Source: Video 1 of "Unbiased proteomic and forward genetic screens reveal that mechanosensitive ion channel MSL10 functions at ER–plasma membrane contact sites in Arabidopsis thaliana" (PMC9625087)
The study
The authors look for proteins that work with MSL10, using proteomics, a genetic screen and live imaging. One protein they examine is synaptotagmin 5 (SYT5), which they image in its normal form and in a form carrying a single amino acid change.

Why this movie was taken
It shows the normal, unmutated SYT5, as the reference for a matching movie of the altered version. SYT5 fused to the red fluorescent protein mRFP (shown in magenta) was expressed transiently in tobacco (Nicotiana benthamiana) leaves, and epidermal cells on the lower (abaxial) leaf side were imaged by confocal microscopy 5 days after infiltration. Magenta reports where SYT5-mRFP is. Single panel; images every 3 s for 2 min, with the clock printed top right running from 00:00 to 01:57 min:sec. The file has more frames than time points, so neighbouring frames may repeat. Scale bar 10 µm. A white arrowhead is drawn on the frames; the caption does not explain it.

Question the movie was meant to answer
Where in the cell is normal SYT5-mRFP found, and how does its pattern behave over two minutes?

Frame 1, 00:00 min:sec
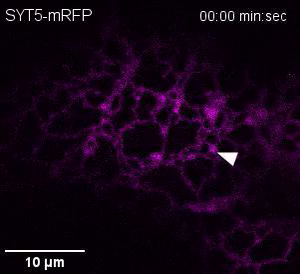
In these leaf epidermal cells a large vacuole presses a thin layer of cytoplasm against the plasma membrane, and within that layer the cortical ER forms a network of tubules and small sheets. From other work, plant synaptotagmins such as SYT5 are anchored in the ER by an N-terminal membrane segment, carry a lipid-transporting SMP domain, and reach across to anionic lipids of the plasma membrane with C2 domains, so they tether the two membranes at ER–plasma membrane contact sites. Myosin pulling along actin normally keeps the rest of the ER moving, while contact sites tend to stay put. The movie can therefore test whether normal SYT5 marks persistent sites on a changing network.

At the start, SYT5-mRFP traces an ER-like net: thin strands meet at junctions and enclose meshes from about 1 to 5 µm across. The protein is uneven along it, with brighter foci and patches, many at junctions, including the one at the arrowhead beside a small mesh. These are probably contact sites, but small ER sheets or locally abundant protein from transient overexpression could look similar, and no plasma membrane marker is shown. One frame cannot tell whether the foci are stable; the following minutes can.

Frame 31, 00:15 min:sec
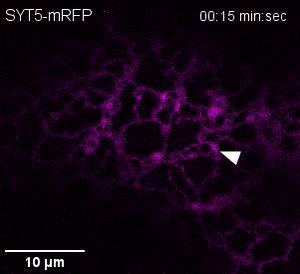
SYT5-mRFP holds its bright sites in place over 15 s, and most of the ER net around them keeps its layout too, so staying put is not yet special to the foci. The whole field slides together by about 0.2 µm; relative to it the arrowhead focus moves by only about 0.1 µm. The focus at the lower edge of the large central mesh and the broader patch above the arrowhead also remain, as does the strand dividing the two large meshes.

Below those meshes the network is less settled: strands bend and shift within 3–6 s, and by 00:09–00:15 a second strand runs beside one arm of the V-shaped mesh. The small mesh beside the arrowhead also changes outline. Myosin-driven pulling and sliding of tubules is the likely cause, though a strand entering the thin focal plane could look like a new one. In the same kind of leaf cell the related SYT1 gathers at stable spots on relatively stationary ER, with less on fast-moving strands (PMC5100027). The foci here fit that pattern, but fixed junctions or small sheets remain possible, and the protein inside them could still be exchanging.

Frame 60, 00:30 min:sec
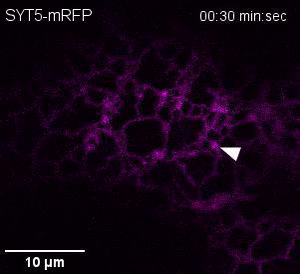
SYT5-mRFP keeps its main bright sites for another 15 s while parts of the ER next to them are remodelled, so the persistence now spans 30 s. The arrowhead focus moves about 0.2 µm, and so does the whole net; its distance to the focus under the large central mesh stays at 7.0–7.2 µm. The focus is therefore held within the network, and its apparent creep is drift of the whole field. The strand dividing the two large meshes also holds.

Around them, the narrow gap between paired strands linking these two foci largely closes by 00:21, as if tubules had slid together, though it is less clearly closed at 00:27. Small meshes about 1 µm wide become clearer just above the arrowhead focus from 00:18. The broader patch loosens by 00:24–00:30 and its brightest part shifts by about 0.7 µm, so it is probably a small ER sheet or dense tubules, not one fixed contact site. Below the V, the broad band briefly resolves at 00:27 into a compact focus and a separate patch, with a short stem joining the V's tip to the focus. The smaller foci remain the better contact-site candidates.

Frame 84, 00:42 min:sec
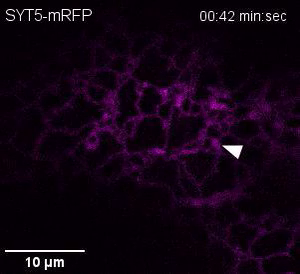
SYT5-mRFP still holds its main foci while some ER strands between them change course, extending the persistence to 42 s. The arrowhead focus moves about 0.3 µm, nearly all of it shared with the rest of the net. The focus under the large central mesh stays in place but flattens along its strand from 00:36, so the SYT5-rich membrane there is deformable rather than a rigid spot.

The larger change is fast: between 00:39 and 00:42 an ER strand comes to lie about 1 µm inside the upper left border of the large central mesh, cutting off its corner, probably a tubule sliding or being pulled by actin–myosin, though a slight focus shift could contribute. The strand dividing the two large meshes keeps its place and width through the same step, so the pull is local. Below them, the left arm of the V also stays where it was, but its companion strand lies about 1 µm closer to it at 00:42 than it did at 00:15–00:24. The broad patch regains a compact bright core by 00:33–00:39 and its brightest part returns toward its earlier place, so its loosening was not lasting dispersal.

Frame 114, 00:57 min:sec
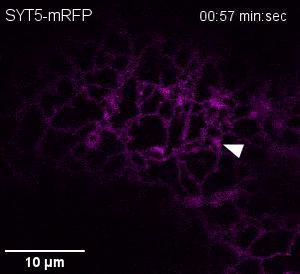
The cortical ER is adding crosslinks to its network while SYT5-mRFP keeps its main foci in place, now for 57 s. Between 00:48 and 00:51 a strand about 4 µm long appears across the large mesh right of the dividing strand, within one 3 s step. It lies in mid-mesh when first seen, then shifts about 0.5 µm sideways and by 00:57 is brighter and looks paired. Another strand splits the smaller mesh to the upper left by 00:51 and also lasts. Tubule growth could do this, since plant ER tubules grow at 1–1.5 µm/s (PMC5216105), but a tubule sliding across or rising into focus would look the same. SYT5 is the only label, so SYT5 entering a tubule that was already there cannot be excluded either.

Beyond that smaller mesh, a short strand about 1 µm long pokes from a junction into a larger, empty mesh by 00:54–00:57 and ends freely there, as a growing tubule tip would. The arrowhead focus moves only with the whole net, even as the strand below it becomes thicker and more distinct by 00:57. This favours local anchorage, though without a plasma membrane marker contact sites remain unproven.

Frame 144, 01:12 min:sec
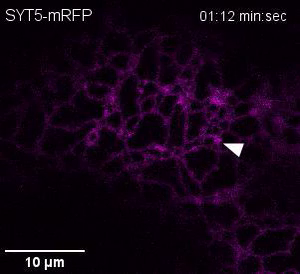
The cortical ER extends a tubule across an empty mesh, and here the growth itself can be followed. The short strand that poked into the larger mesh beyond the small split mesh is gone by 01:00–01:03. At 01:09 a strand about 2 µm long projects from the same border, and by 01:12 a faint strand spans the whole mesh, about 4.5 µm. A failed probe followed by a successful one explains this order well, and a speed near 1 µm/s matches plant ER tubule growth (PMC5216105). Because it starts from one border and lengthens, a whole tubule rising into focus is less likely than for the crosslink seen earlier.

That earlier crosslink persists in every later time point and keeps its place to within about 0.1 µm from 01:00. It was broad and paired at 00:57 and by 01:12 is a thin, nearly straight strand running down to a star-like junction below it; tension along the tubule or merging of two adjacent strands could explain this.

SYT5-mRFP keeps its arrowhead focus for 72 s, moving only with the whole net. The strand below it brightens at 01:06–01:09 and is about a quarter dimmer at 01:12, so the amount of labelled membrane in focus there varies while the focus stays.

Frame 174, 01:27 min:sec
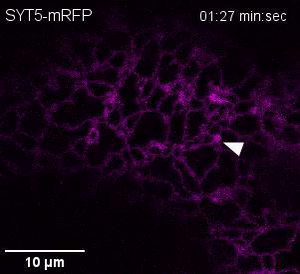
SYT5-mRFP keeps its arrowhead focus for 87 s, fixed within the slowly drifting net. The focus stands out most at 01:15 and by 01:27 is back to its usual contrast, so it fluctuates without building up. The ER strand below it is clear at 01:15–01:18 and then thins.

The strand that grew across the outer mesh by 01:12 is well defined by 01:15 and still spans it at 01:27, so the new tubule has probably joined the ER on the far side instead of retracting. The ER elsewhere keeps remodelling. Two rounded meshes above the large central mesh become narrow and slanted again from 01:15–01:21, probably as tubules slide. The paired strands along the left arm of the V, in contrast, stay parallel and roughly 1 µm apart throughout, so even close neighbours need not merge. Below the V, a continuous SYT5-rich band separates by 01:18 into a broad patch and a smaller focus, perhaps a small sheet contracting around more persistent sites. The focus under the central mesh stays in place but looks looser by 01:27, so SYT5-rich sites persist without holding a fixed shape.

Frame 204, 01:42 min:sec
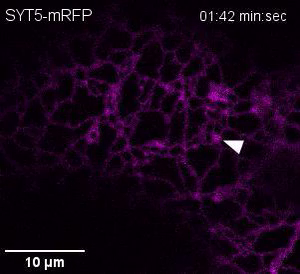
SYT5-mRFP keeps its arrowhead focus for 102 s, again fixed within the net to about 0.1–0.2 µm, but the focus is looser and dimmer at 01:39–01:42. The focus under the central mesh flattens along its strand. These SYT5-rich sites change shape while their position is held, as flexible tethering to the plasma membrane would allow. The broad patch above the arrowhead behaves differently: it looks wider from 01:30–01:33, and its brightest part now lies roughly 0.7 µm farther from the arrowhead focus than at the start, which again suggests a small sheet or dense tubules.

Outside these sites, ER strands form straighter and more joined routes. The crosslink that appeared at 00:51 lines up with strands above and below it at 01:33 and again at 01:42, probably under tension. The V's tip is linked by a short stem to the focus below it, clearly so from 01:36, making the V a Y. Farther out, beyond the V, a thick SYT5-containing strand appears along a large mesh by 01:33 and runs out of the imaged area. ER tubules bundling along actin could produce it, but so could a deeper strand rising into focus.

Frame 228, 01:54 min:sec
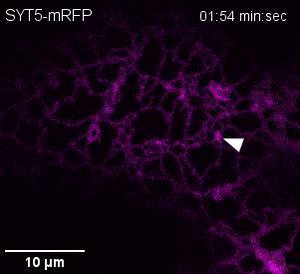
SYT5-mRFP keeps its arrowhead focus to 114 s, nearly the whole movie and still fixed within the net, and the focus becomes compact again by 01:45 and narrower by 01:54. Its recovery after the dimming at 01:42 fits reversible reshaping at a held site, though small focus shifts could also alter its brightness. The focus under the large central mesh instead opens into paired strands around a narrow gap, so it was probably partly dense tubules rather than one fixed contact.

The largest change is beyond the V, at the far end of the network. The thick SYT5-containing strand thins again by 01:45–01:48 while a bright patch builds at its lower end, at the border of the imaged area, and is about 3 µm across by 01:48–01:51. ER membrane is probably streaming in from outside the field or gathering into a sheet, although deeper ER entering focus could look similar. The crosslink persists but loses its long straight alignment, with a small round mesh at its lower end from 01:48, so any tension was temporary. SYT5 thus marks both mobile ER and persistent sites, but only a plasma membrane marker could confirm contacts.

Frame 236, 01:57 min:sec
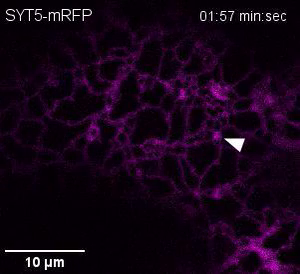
SYT5-mRFP still marks the arrowhead focus at the last time point, 117 s after the start, while ER in a more distant part of the network is reorganised within one 3 s step. The focus keeps its place in the net and looks slightly broader.

Beyond the V, the SYT5-rich patch becomes a star-shaped hub with thick arms, and its bright region extends about 2–3 µm toward the V. Such speed, 0.6–0.9 µm/s, fits myosin-driven ER flow, though deeper ER could still be entering focus. Below the V, the broad band again resolves into a compact focus with a thinner arm, as it did at 00:27 and 01:18, which supports a persistent site within a reversibly spreading sheet. The stem linking the V's tip to the neighbouring focus is clear again after being faint at 01:54.

Over two minutes, normal SYT5 therefore occupies a network that is mostly stable in layout, with local remodelling, plus long-lived brighter foci. Dim junctions last as long as many of the foci, so duration alone does not mark a contact site. The foci are probably plasma membrane contacts because SYT5 is concentrated in them, but this movie cannot prove tethering.

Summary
The cortical ER lies in the thin cytoplasm beneath the plasma membrane, where actin–myosin normally keeps its tubules moving. From other work, SYT5 is ER-anchored, carries C2 domains that bind plasma membrane lipids, and shows a beads-and-strings pattern in Arabidopsis (PMC7337092), so it could fix parts of this network in place.

SYT5-mRFP labels ER strands throughout and is richer at foci and patches. The whole field drifts by about 1.6 µm, but within it the arrowhead focus keeps its place to about 0.2 µm from 00:00 to 01:57 while it loosens and compacts. Much of the surrounding net also keeps its layout. Remodelling is local: a crosslink appears within one step at 00:48–00:51 and stays, a tubule probes an outer mesh at 00:54–00:57, withdraws and crosses it by 01:12, and meshes open, narrow and merge. Beyond the V, a bright patch appears at the border of the imaged area at 01:45–01:48 and becomes a broad hub by 01:57.

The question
Normal SYT5-mRFP is found across a reticulate, ER-like network and is concentrated in foci and patches. The pattern combines fast local changes, within 3–6 s, with a largely stable framework: on the calmer side of the network about 80% of the starting strands are still occupied after two minutes.

The movie answers the question partly. Persistence is clear at the arrowhead in 00:00, 00:30, 01:12, 01:42 and 01:57, and remodelling in the crosslinks and the hub. ER identity is inferred from shape. Contact sites are a probable reading, since no ER or plasma membrane marker is present and overexpression may enlarge the pattern. In the matching movie, SYT5 S66F also traces a reticulate net, which changes more over the same time; with one movie each, from different cells, that difference may not come from the mutation.

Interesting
1. The foci are not alone in persisting: dim ER junctions and many tubules last the whole movie too. The arrowhead focus and the focus under the central mesh stay 7.0–7.3 µm apart until 01:48. SYT5 may sit on a framework that is already immobile, or help to hold it. The related SYT1 gathers on stationary ER in the same kind of leaf (PMC5100027), and ER without a tagged SYT also has persistent points (PMC4033215). Sure of the persistence, unsure of SYT5's part. A luminal ER marker with and without SYT5-mRFP, plus latrunculin B, would separate these.

2. A tubule appears to grow, retract and grow again from one border of an outer mesh, crossing about 4.5 µm between 01:06 and 01:12 and lasting to the end. Fairly sure, because it lengthens from one side. Faster imaging with an actin marker would show what guides it.

3. SYT5 forms a ring roughly 1–2 µm wide beside the central mesh in nearly every time point, clearest after 00:54. ER might wrap a stationary organelle, or SYT5 might border another type of contact, as SYT1 does around enlarged VAP27 sites (PMC5100027). Sure that it persists, unsure what it encloses. Co-imaging with VAP27, Golgi, peroxisome and mitochondrial markers would test this.

4. The hub beyond the V may be ER streaming in from outside the imaged area, tubules becoming a sheet, or deeper ER rising into focus. Low confidence. Fast z-stacks over a wider field would distinguish these.

